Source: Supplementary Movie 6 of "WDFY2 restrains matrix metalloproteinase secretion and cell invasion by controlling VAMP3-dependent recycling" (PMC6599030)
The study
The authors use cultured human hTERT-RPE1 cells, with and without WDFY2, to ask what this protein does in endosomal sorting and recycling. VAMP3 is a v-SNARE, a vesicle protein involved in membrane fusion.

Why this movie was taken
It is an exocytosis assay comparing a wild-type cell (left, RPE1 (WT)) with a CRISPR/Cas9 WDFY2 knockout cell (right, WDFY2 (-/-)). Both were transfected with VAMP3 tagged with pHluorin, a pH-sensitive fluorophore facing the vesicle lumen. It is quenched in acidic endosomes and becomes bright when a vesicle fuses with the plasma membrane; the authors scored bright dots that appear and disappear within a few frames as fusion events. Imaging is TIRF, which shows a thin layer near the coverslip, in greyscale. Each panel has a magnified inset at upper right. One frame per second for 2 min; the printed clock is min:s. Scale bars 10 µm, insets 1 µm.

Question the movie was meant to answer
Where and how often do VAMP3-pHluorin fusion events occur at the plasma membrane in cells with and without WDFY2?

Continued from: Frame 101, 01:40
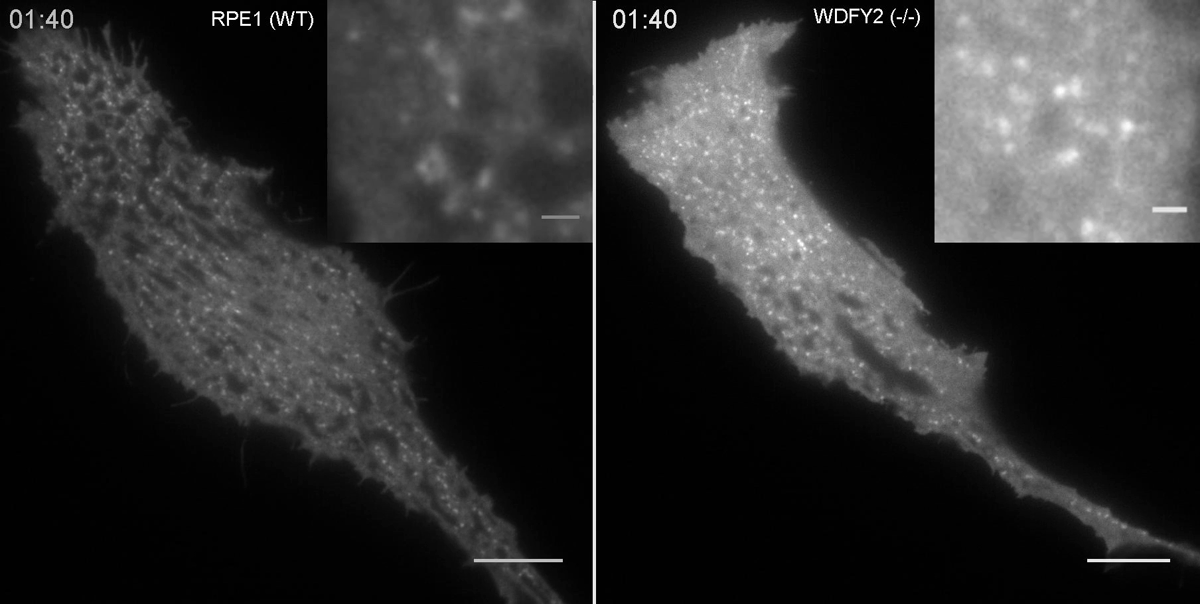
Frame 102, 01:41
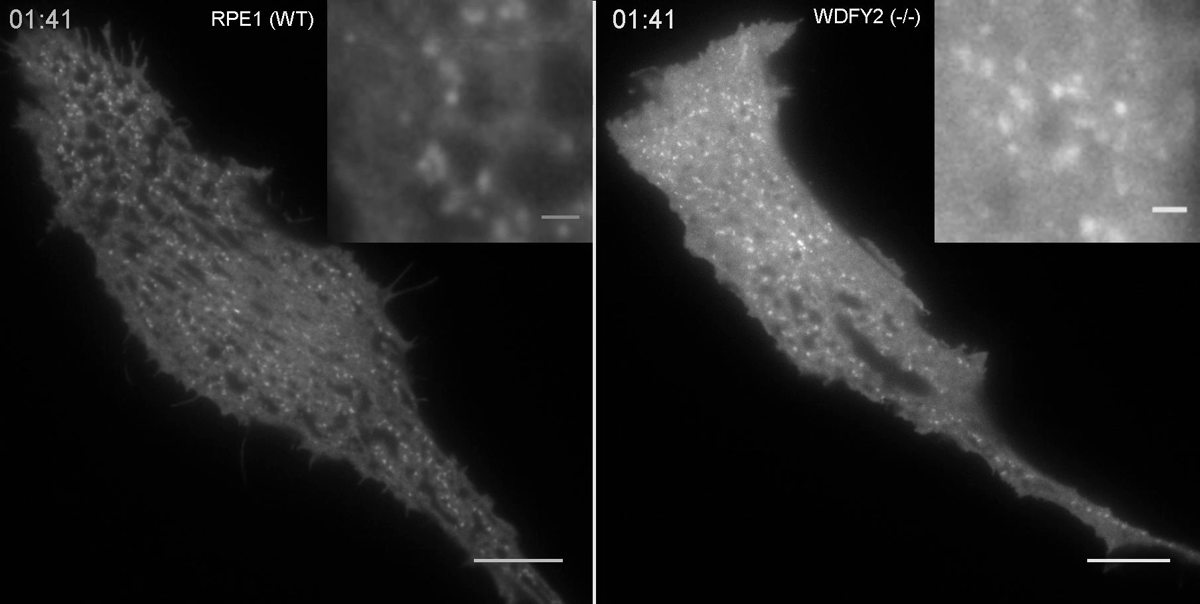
The knockout cell probably moves a VAMP3-bearing endosome along its ventral surface here. In its inset, the long-lived spot nearer the cell edge loses its position, and a similarly bright spot sits about half a micrometre away at 01:41, while the pair above the dark patch barely shifts, so this is not whole-cell drift. That step in one second is within the range of motor-driven endosome transport in other cells. If it is the same spot, the fixed VAMP3 cluster or endocytic site I allowed earlier becomes less likely. One spot fading as a separate carrier fuses nearby would look the same, so I would not score it as a fusion.

The faint extension beside it breaks into separate patches, fitting a short-lived tubule or a dispersing row of vesicles. The elongated spot below the dark patch dims and broadens, perhaps as its VAMP3 spreads.

The wild-type ring closes into a more compact cluster and its neighbour persists, again without a clear flash.

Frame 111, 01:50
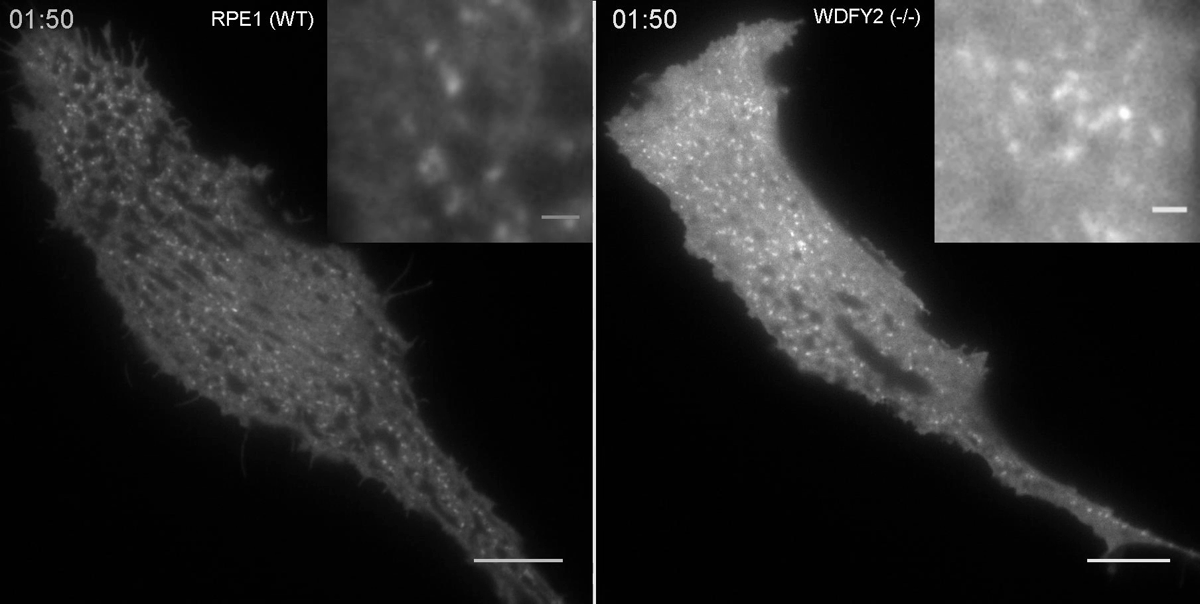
The knockout cell probably fuses a large VAMP3 carrier here, the largest flash in its inset so far. Only dim puncta lie near the cell edge at 01:44, and a modest spot at 01:45. By 01:46 an intense, elongated patch with a short tail is there, which narrows into a rod about a micrometre long at 01:47. The rod has lost only about a fifth of its signal by 01:48 and about half by 01:49; at 01:50 a smaller bright spot remains with a faint arm. The sudden onset fits pHluorin unquenching. The slow fade and rod shape suggest a tubular carrier emptying gradually, or two adjacent fusions; a tubule swinging into the TIRF layer is less likely but possible. The residual spot may be VAMP3 not yet dispersed, or already clustering for retrieval.

The spot I read as a moving endosome at 01:41 has faded by 01:42, so a brief fusion now fits at least as well.

In the wild-type inset, the upper punctum brightens by about half at 01:46 and stays bright to 01:50, and the spot beside the lower cluster stretches into a short streak at 01:47 and weakens by 01:50. Both were there beforehand, so they are weak candidates, with VAMP3 perhaps added to standing clusters. Outside the inset a wild-type spot flashes beside a punctum at 01:47 and is gone at 01:48.

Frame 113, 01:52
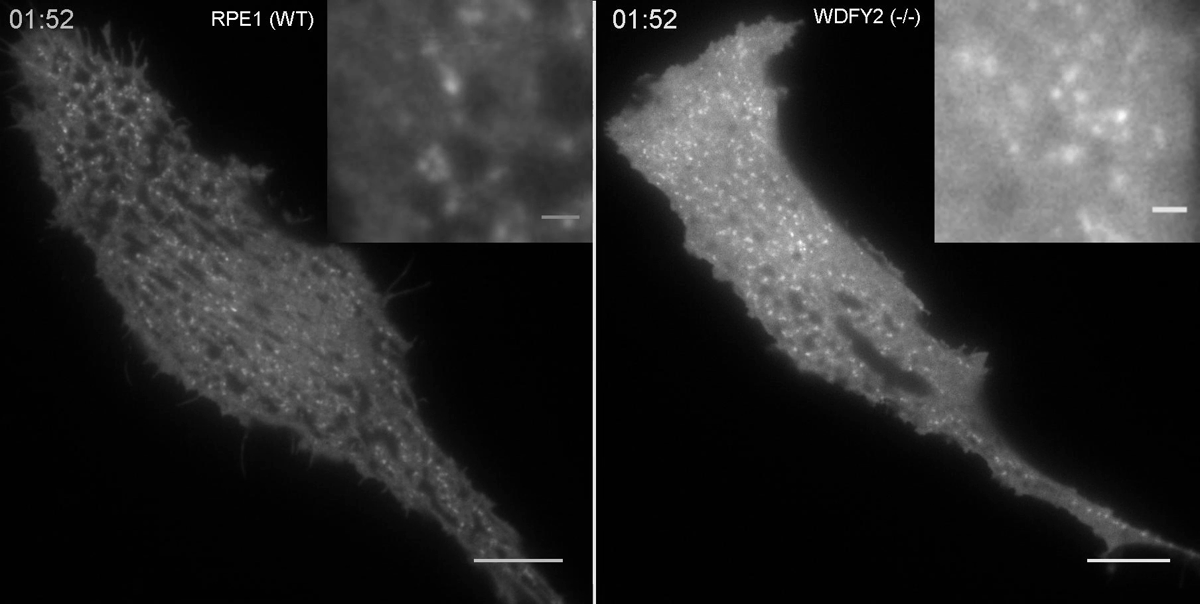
Neither inset shows a clear new VAMP3 fusion here; the knockout is mainly clearing or rearranging what its 01:46 candidate left behind. The residual spot stays in place through 01:52, only slightly dimmer, while its faint arm breaks into separate puncta by 01:51 and is mostly reduced to one by 01:52. VAMP3 that simply diffused away after full fusion should not linger like this, so some is probably held in a cluster, perhaps awaiting retrieval, or in a carrier that has not fully emptied. In neurons, some fused vesicles likewise hold receptors at the insertion site before releasing them (PMC4217495). The broken arm could be a fragmenting tubule or neighbouring puncta that had briefly lined up.

The curved group above the dark patch also separates into distinct spots. Farther below the residual spot, a faint patch at 01:51 gathers into a dim punctum at 01:52, too weak to score as a fusion.

Outside the insets each cell gives a one-second candidate at 01:51: in the wild-type cell body a bright spot beside standing puncta, and in the middle of the knockout a small spot on bare membrane, both gone at 01:52. The wild-type inset keeps its upper punctum and its ring-like lower cluster, while the neighbouring spot dims further.

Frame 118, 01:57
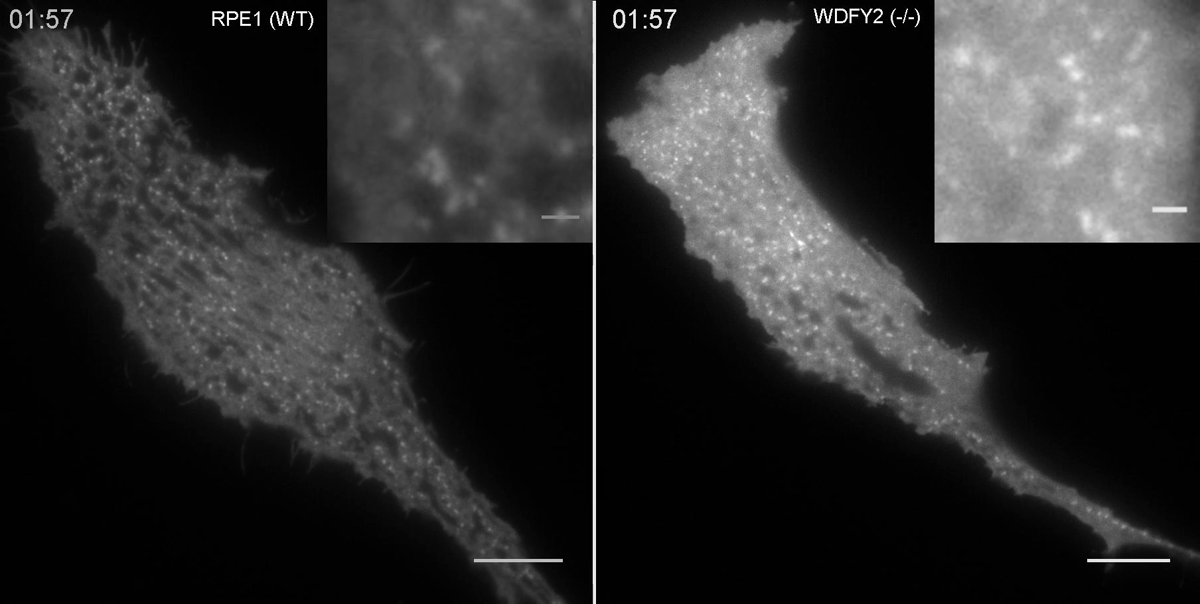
The knockout inset shows no clear new VAMP3 fusion here; VAMP3 left at the 01:46 site keeps reorganising instead. The residual spot curls into a short hook at 01:53, becomes a flatter patch slightly nearer the tail by 01:54, and is still there, dimmer, at 01:57. Over ten seconds after the flash, this shape-changing remnant suits a cluster or a mobile, incompletely emptied carrier better than VAMP3 freely diffusing after complete fusion.

Above the dark patch, an existing punctum brightens over several seconds to 01:56 and is gone at 01:57, while a neighbour farther from the patch lengthens into a pair. The slow build-up argues against a single fusion; the sudden loss could be the structure moving to join its neighbour, or a vesicle pulling away from the membrane.

The wild-type upper punctum, bright for eight seconds, halves within one second at 01:54 and is barely distinct by 01:57. The spot beside the lower cluster also vanishes at 01:54 but is back at 01:55, as expected of a vesicle or membrane patch shifting in depth. The upper punctum's lasting loss may be retrieval into an acidifying vesicle. Outside the inset, in the end of the cell that bears many fine protrusions, a spot flashes up at 01:56 and is already fading at 01:57, a good wild-type fusion candidate.

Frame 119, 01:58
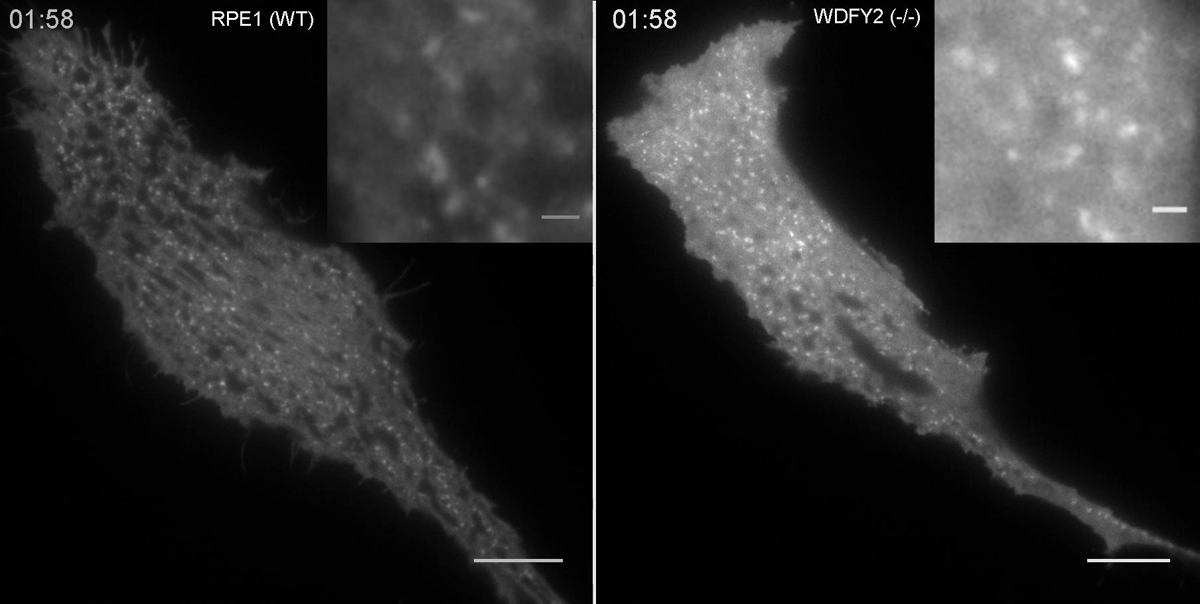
Neither cell shows a clear new VAMP3 fusion in this second; both mostly rearrange VAMP3 that was already visible. In the knockout inset, the elongated pair above the dark patch gathers into one compact, brighter spot by 01:58. Since VAMP3 was already there, and this site has repeatedly clustered and separated, two vesicles or clusters coming together is at least as likely as a carrier fusing. It would have to fade quickly to count.

The remnant near the 01:46 site rounds up and persists 12 seconds after that flash, which further favours VAMP3 held in a cluster or an incompletely emptied carrier over free diffusion. The streak below the dark patch dims and broadens, while a small punctum to its side becomes slightly clearer, too weakly to score.

The wild-type lower cluster persists with a less distinct ring, and its upper punctum remains barely distinct, again without a flash.

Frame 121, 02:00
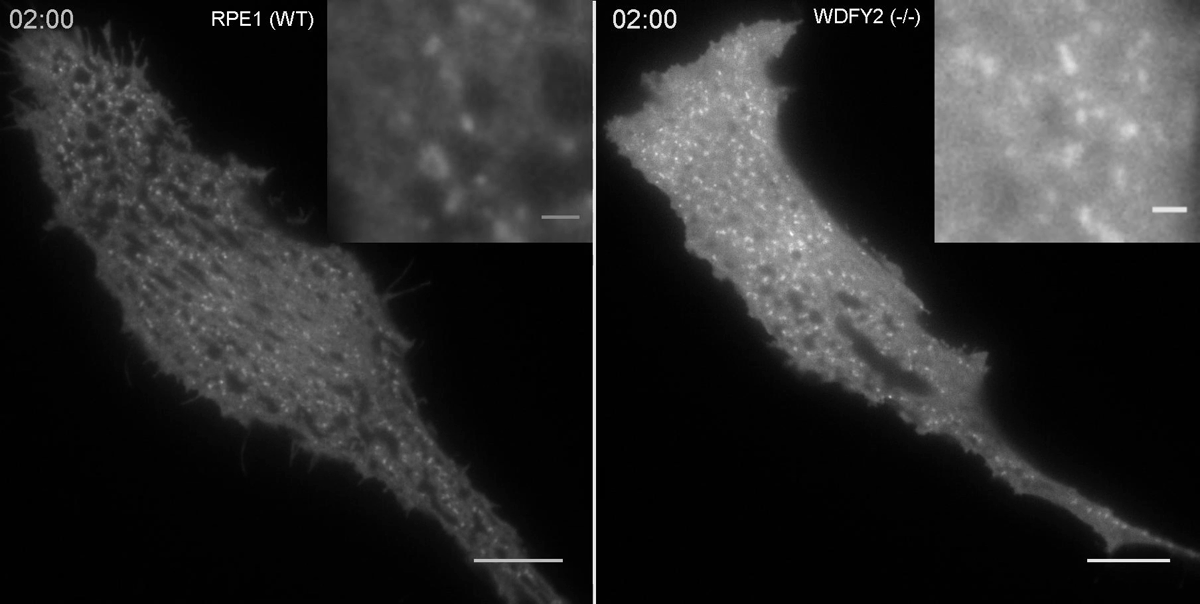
The wild-type inset gives its cleanest VAMP3 onset just as the movie ends. A compact spot appears above and to the side of the lower cluster at 01:59, where nothing stood out at 01:58, and is as bright at 02:00. The one-second onset fits a carrier opening and unquenching its pHluorin, but without seeing it vanish I cannot exclude a vesicle entering the TIRF layer. The upper punctum returns as a short streak at 01:59 and is dim again at 02:00, while a small spot beside it has stayed steady. That flicker suits a structure changing depth, so its fading need not mean that its VAMP3 was lost.

In the knockout, the compact spot above the dark patch is still there at 01:59 and stretches into a short rod by 02:00 instead of disappearing, which favours vesicles or clusters rearranging.

Over two minutes, VAMP3 carriers probably fuse in both cells. The knockout inset has the more convincing flashes (00:04, 00:27, 01:05, 01:46), which fits WDFY2 restraining VAMP3 delivery, but the wild-type cell flashes clearly outside its inset (00:04, 01:01, 01:30, 01:56). The inset contrast therefore overstates what two cells of unequal brightness can show.

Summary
Endosomes sort VAMP3 into carriers, in which lumenal pHluorin is dark while the interior is acidic. Fusion opens the carrier to neutral medium, so the reporter flashes before VAMP3 spreads, clusters or is retrieved. Both cells keep a diffuse surface pool and many puncta throughout, most of which persist, move or rearrange too slowly to be single fusions.

Both cells probably fuse VAMP3 carriers. In the knockout inset the best candidates are at 00:04, where the spot widens from about 0.5 to 1 µm as it fades, 00:27, 01:05, and 01:46, a micrometre-long rod that halves by 01:49 and leaves a remnant. Weaker ones come at 00:06, 00:17, 00:33, 01:20 and 01:41. The wild-type inset mainly remodels existing clusters, with a one-second flare at 01:33 and an unfinished onset at 01:59. Outside its inset, however, the wild-type cell flashes clearly at 00:04, 01:01, 01:30 and 01:56. A visible carrier travelling about 0.6 µm/s in the wild type at 00:49 shows that movement can mimic some events.

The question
Where: candidate fusions are scattered over the ventral surface of both cells, not concentrated at the margin. In the knockout they favour the broad end opposite the tail, about 1.4 to 2.5 times more than its area predicts.

How often: the movie does not settle it. The insets favour the knockout, four convincing flashes against an incomplete wild-type one. Counting brief flashes over the whole visible surface, the answer depends on how brightness is treated. With one absolute threshold the knockout has over twice as many per area; relative to each cell's membrane signal the wild type has more; set against local fluctuation they are close (about 16 against 18 to 41 against 59 per 1000 µm² in two minutes, wild type first). The knockout's membrane signal is about 1.8 times brighter, from expression, delivery or retrieval. Restraint of VAMP3 delivery by WDFY2 fits the insets and the absolute count, but needs many cells, matched for expression, with WDFY2 restored.

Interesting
1. Fusion sites differ in what happens next. VAMP3 spreads at 00:04 in the knockout, fades in place at 01:01 in the wild type, and lingers for over ten seconds at the knockout's 01:46 site. The last could mean incomplete emptying or capture in an endocytic cluster; in neurons some vesicles hold receptors at the site by closing and reopening their pore (PMC4217495). The persistence is clear, its cause is not. Imaging with clathrin and brief acidic washes, which quench only surface-exposed pHluorin, would separate these.

2. In the wild-type cell, puncta lie between dark streaks running along the cell's long axis, a pattern less evident in the knockout. Actin bundles or membrane topography may confine VAMP3. Linking it to genotype is a guess from two cells. Co-imaging actin and a neutral membrane marker would test it.

3. A notch in the knockout's edge, visible in the inset at 00:00, fills within about six seconds, reopens from about 00:50 and closes again by about 01:28. This is repeated edge movement or lifting from the coverslip, not steady protrusion. VAMP3 is needed for lamellipodia to form during adhesion of CHO cells (PMC2925818), so recycled membrane might contribute, but that is speculative. Mapping fusions against edge motion, with and without VAMP3 depletion, would test it.

